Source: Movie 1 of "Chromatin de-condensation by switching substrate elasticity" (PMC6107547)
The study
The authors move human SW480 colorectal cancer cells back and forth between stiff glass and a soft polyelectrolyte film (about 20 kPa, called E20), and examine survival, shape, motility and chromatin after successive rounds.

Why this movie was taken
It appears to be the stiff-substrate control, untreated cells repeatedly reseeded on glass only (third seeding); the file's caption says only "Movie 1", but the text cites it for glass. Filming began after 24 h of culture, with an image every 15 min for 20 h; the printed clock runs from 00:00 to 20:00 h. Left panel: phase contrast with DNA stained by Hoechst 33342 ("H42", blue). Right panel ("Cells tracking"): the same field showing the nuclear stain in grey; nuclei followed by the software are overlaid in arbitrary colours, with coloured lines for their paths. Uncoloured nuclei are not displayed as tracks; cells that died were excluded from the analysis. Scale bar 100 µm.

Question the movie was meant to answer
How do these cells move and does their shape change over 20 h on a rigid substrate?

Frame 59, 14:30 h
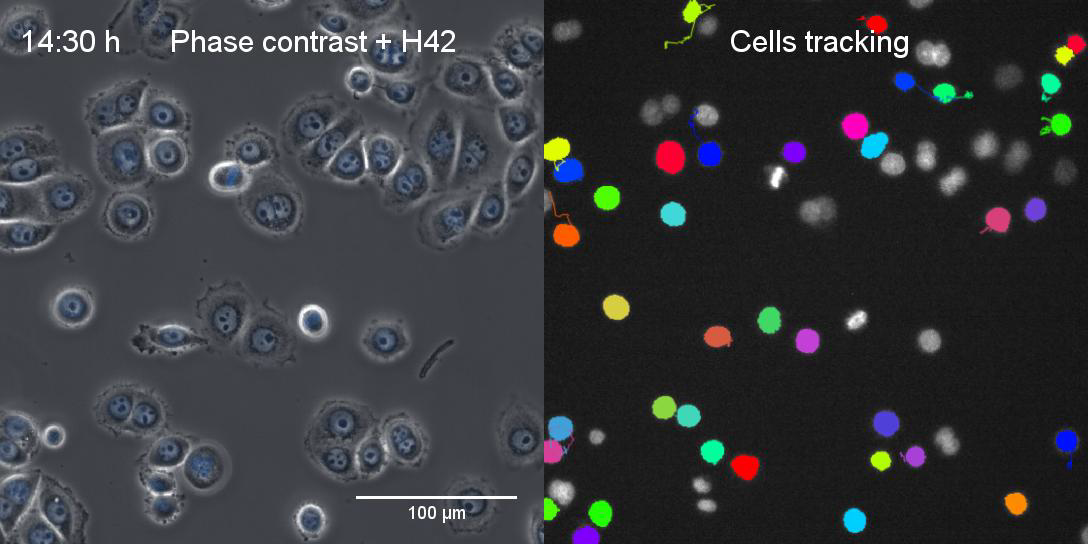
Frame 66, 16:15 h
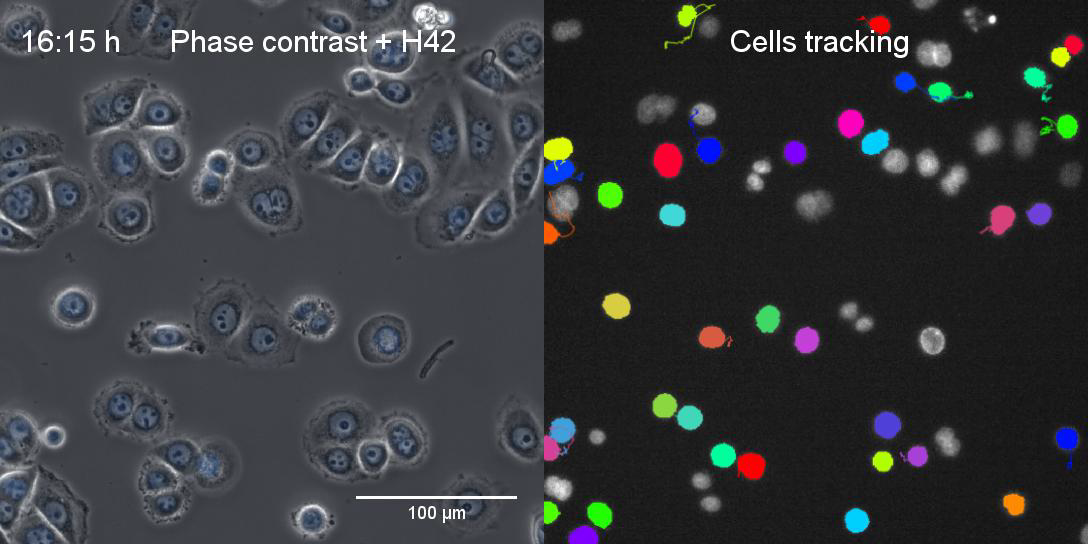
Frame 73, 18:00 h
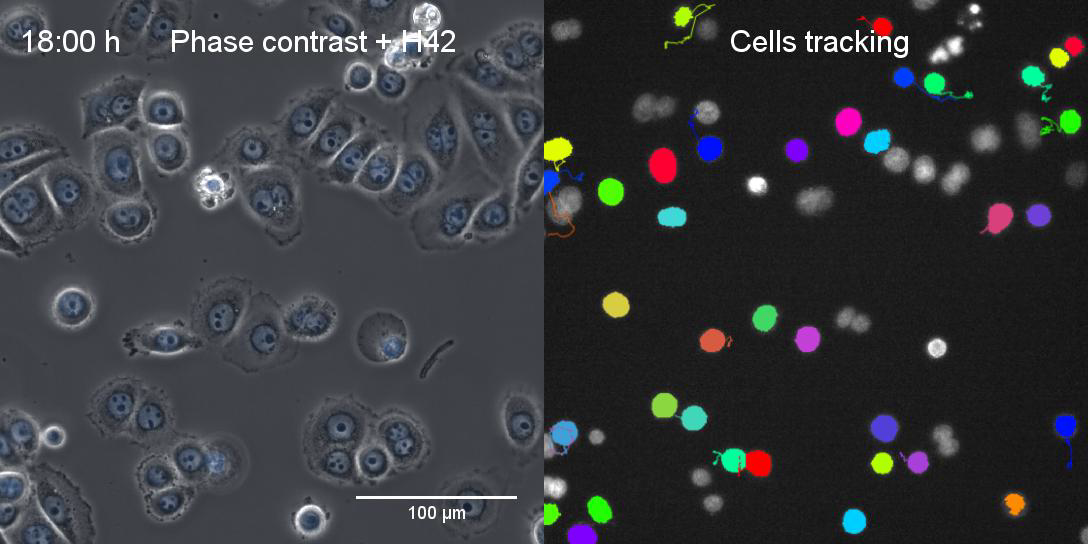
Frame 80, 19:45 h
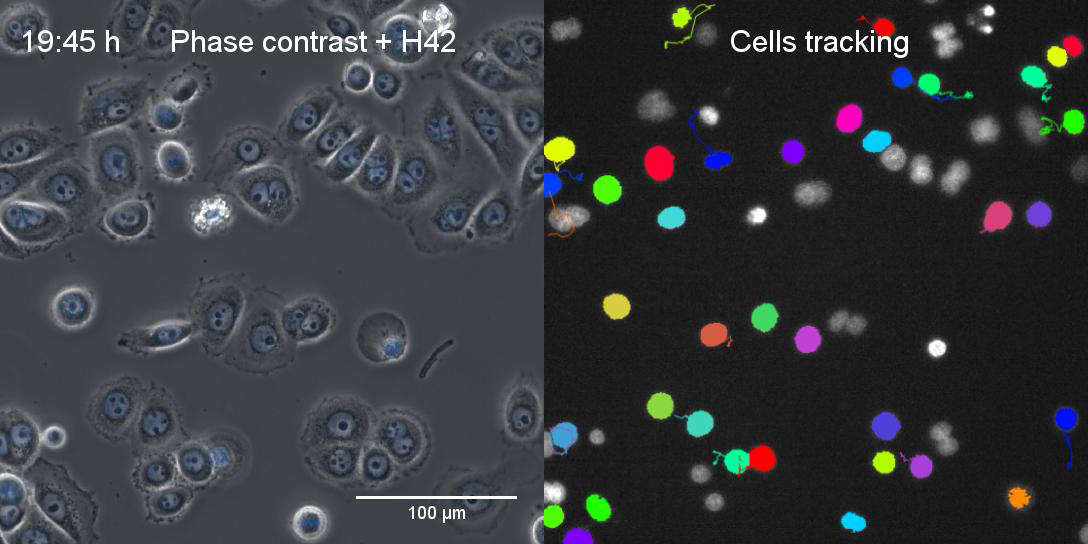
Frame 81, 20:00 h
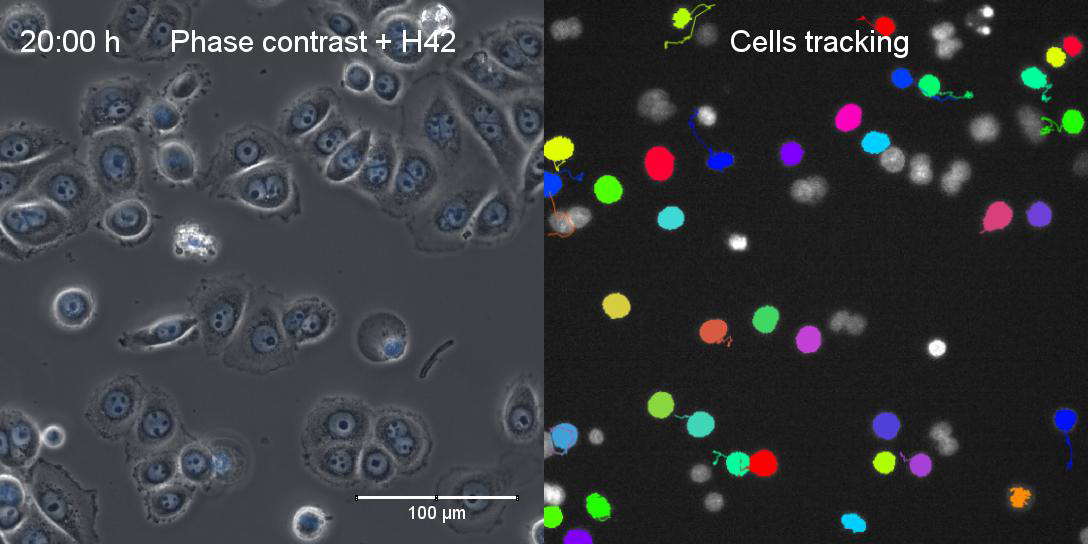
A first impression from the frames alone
Furrow cuts off a nearly DNA-free body that attaches and ruffles. Seen: after a plate at 18:30, the cell pinches at 19:00 with its bright chromatin in one half. The other half, with at most a faint Hoechst speck, flattens and ruffles by 19:45 and is still attached at 20:00. Inference: cytokinesis went ahead without segregation, probably through mitotic exit with a misplaced spindle or furrow, making a natural cytoplast. Known: enucleated cytoplasts can protrude and migrate. If it survives, it is a test of protrusion without a nucleus on glass.

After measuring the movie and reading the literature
Dividing cell pinches off a nearly DNA-free half
One cancer cell on glass divided its cytoplasm but left about 98% of its stained DNA in one half; the other half spread and ruffled for the last hour of filming, but whether it was really cut off was not seen, and the one similar half in the same movie fused back within an hour.

Not shown, and not testable in this file: that the furrow completed, that the body survives, and why segregation failed. There is no membrane or spindle label, no unilluminated control, and filming stops one hour after constriction.

What is seen is solid for one cell, 1 of 16 furrowed divisions inspected. A flat cell rounds, forms a plate at 18:30, constricts at 19:00 and becomes two bodies of comparable size. All bright chromatin is in one. The other spreads, ruffles around its edge and is still attached at 20:00.

The DNA-bearing half keeps 42,000-48,000 units, near the metaphase value of 47,000-51,000; its sister holds 850-1,270, or 2-3%. The same measurement splits two ordinary divisions almost equally, about 25,000 each. The integrated signal does change with condensation, by up to nearly half in the target, but not enough to hide a second chromosome set. The residual speck is above background in every frame, so 'nearly DNA-free' is right and 'anucleate' is not proven.

Several results count against a lasting cytoplast. Another cell made a DNA-poor half at frames 9-11 and was one round cell by 12-13; its track mask suggests that half held a little DNA. Of the 15 other furrowed divisions, about 11 re-merged or left two nuclei in one cell, after about 45 minutes to two hours or more; 2 stayed as two cells and 2 could not be scored. This was by eye and not exhaustive. The target's halves end further apart, about 15 to 21 um, but not steadily. So 0 of 2 DNA-poor halves is shown to persist.

The best description is furrowing beside an unsegregated chromatin mass. Misplaced spindle or furrow is inference. Hoechst 33342 with exposure every 15 minutes might explain the many failed divisions in this field, but cell-line instability or reseeding damage would fit as well.

The passages read, Fig. 3 and the supplement text do not mention it; other figures were not opened. Five other movies gave no case, but the search was too weak to mean absence. The nearest opened paper, on Plk1 inhibition, shows a different uncoupling; colorectal cytokinesis failure (PMC4443816) was seen in abstract only. Furrowing without segregation is a known kind of failure. What remains is one more instance, plus a caution that in this single glass field most divisions I followed did not finish.

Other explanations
1. Out-of-focus second chromatin mass: against, the bright half keeps 42-48k of the 47-51k metaphase signal while normal divisions halve it; about 4%. 2. Incomplete furrow that stays joined or fuses back: for, case F (frames 9-11, one cell by 12-13) and 11 of 15 others reversing; against, the halves spread separately and end further apart. The deciding test (bridge or abscission, longer filming) cannot be run; about 65-70%. This concerns the fate, and is compatible with the main explanation. 3. Unrelated cell or debris: against, the body arises from the same rounded cell between f76 and f77; under 3%. 4. Dying cell shedding cytoplasm: a neighbouring cell (C) that furrowed, re-merged and died at f72 shows local death is possible; against, the body is smooth, spread and ruffling; about 5%. 5. The speck is a lagging chromosome or micronucleus: not resolvable here; about 50%, and would make the body DNA-poor rather than DNA-free.

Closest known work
Opened, by keyword only: PMC1853238, Plk1 inhibition at anaphase onset; the abstract reports chromosomes still move to poles while spindle elongation and cytokinesis fail. Same: uncoupling of segregation and cytokinesis in vertebrate cells; differs: the opposite uncoupling, drug-induced. PMC11468280, Hoechst 33342 in live imaging; no passage on mitosis or phototoxicity matched, so it does not support the dye explanation beyond its abstract. Neither is a close match. Abstract only: PMC4443816, missegregation and cytokinesis failure in human colorectal DLD1 cells; PMC10620154, light-induced mitotic defects; PMC5633387, cytokinesis harmful after Top2 failure in yeast; PMC7500557, cytoplasts and nucleus-independent migration. From established knowledge, not verified here: furrowing beside unsegregated chromosomes giving anucleate halves after forced mitotic exit or topoisomerase II block. Left as new: at most one further instance, in SW480 on glass without an added antimitotic drug.

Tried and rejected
Automatic detection by local brightening flagged only 8 sites in the main movie, including the target but missing most divisions, and 145 in Movie 6, mostly moving nuclei; it cannot support absence. Six hand-inspected sites in Movies 3-6: one unequal DNA-containing split in Movie 3 (frames 38-42, merged by 45-50), no DNA-free half. Case F as a clean repeat: rejected, since its grey signal is hidden by a track mask whose small lobe enters the second half, suggesting some DNA there despite a near-zero colour reading (-1.4, -1.7, 2.3). A literature search for the same outcome in human cells found no direct match.

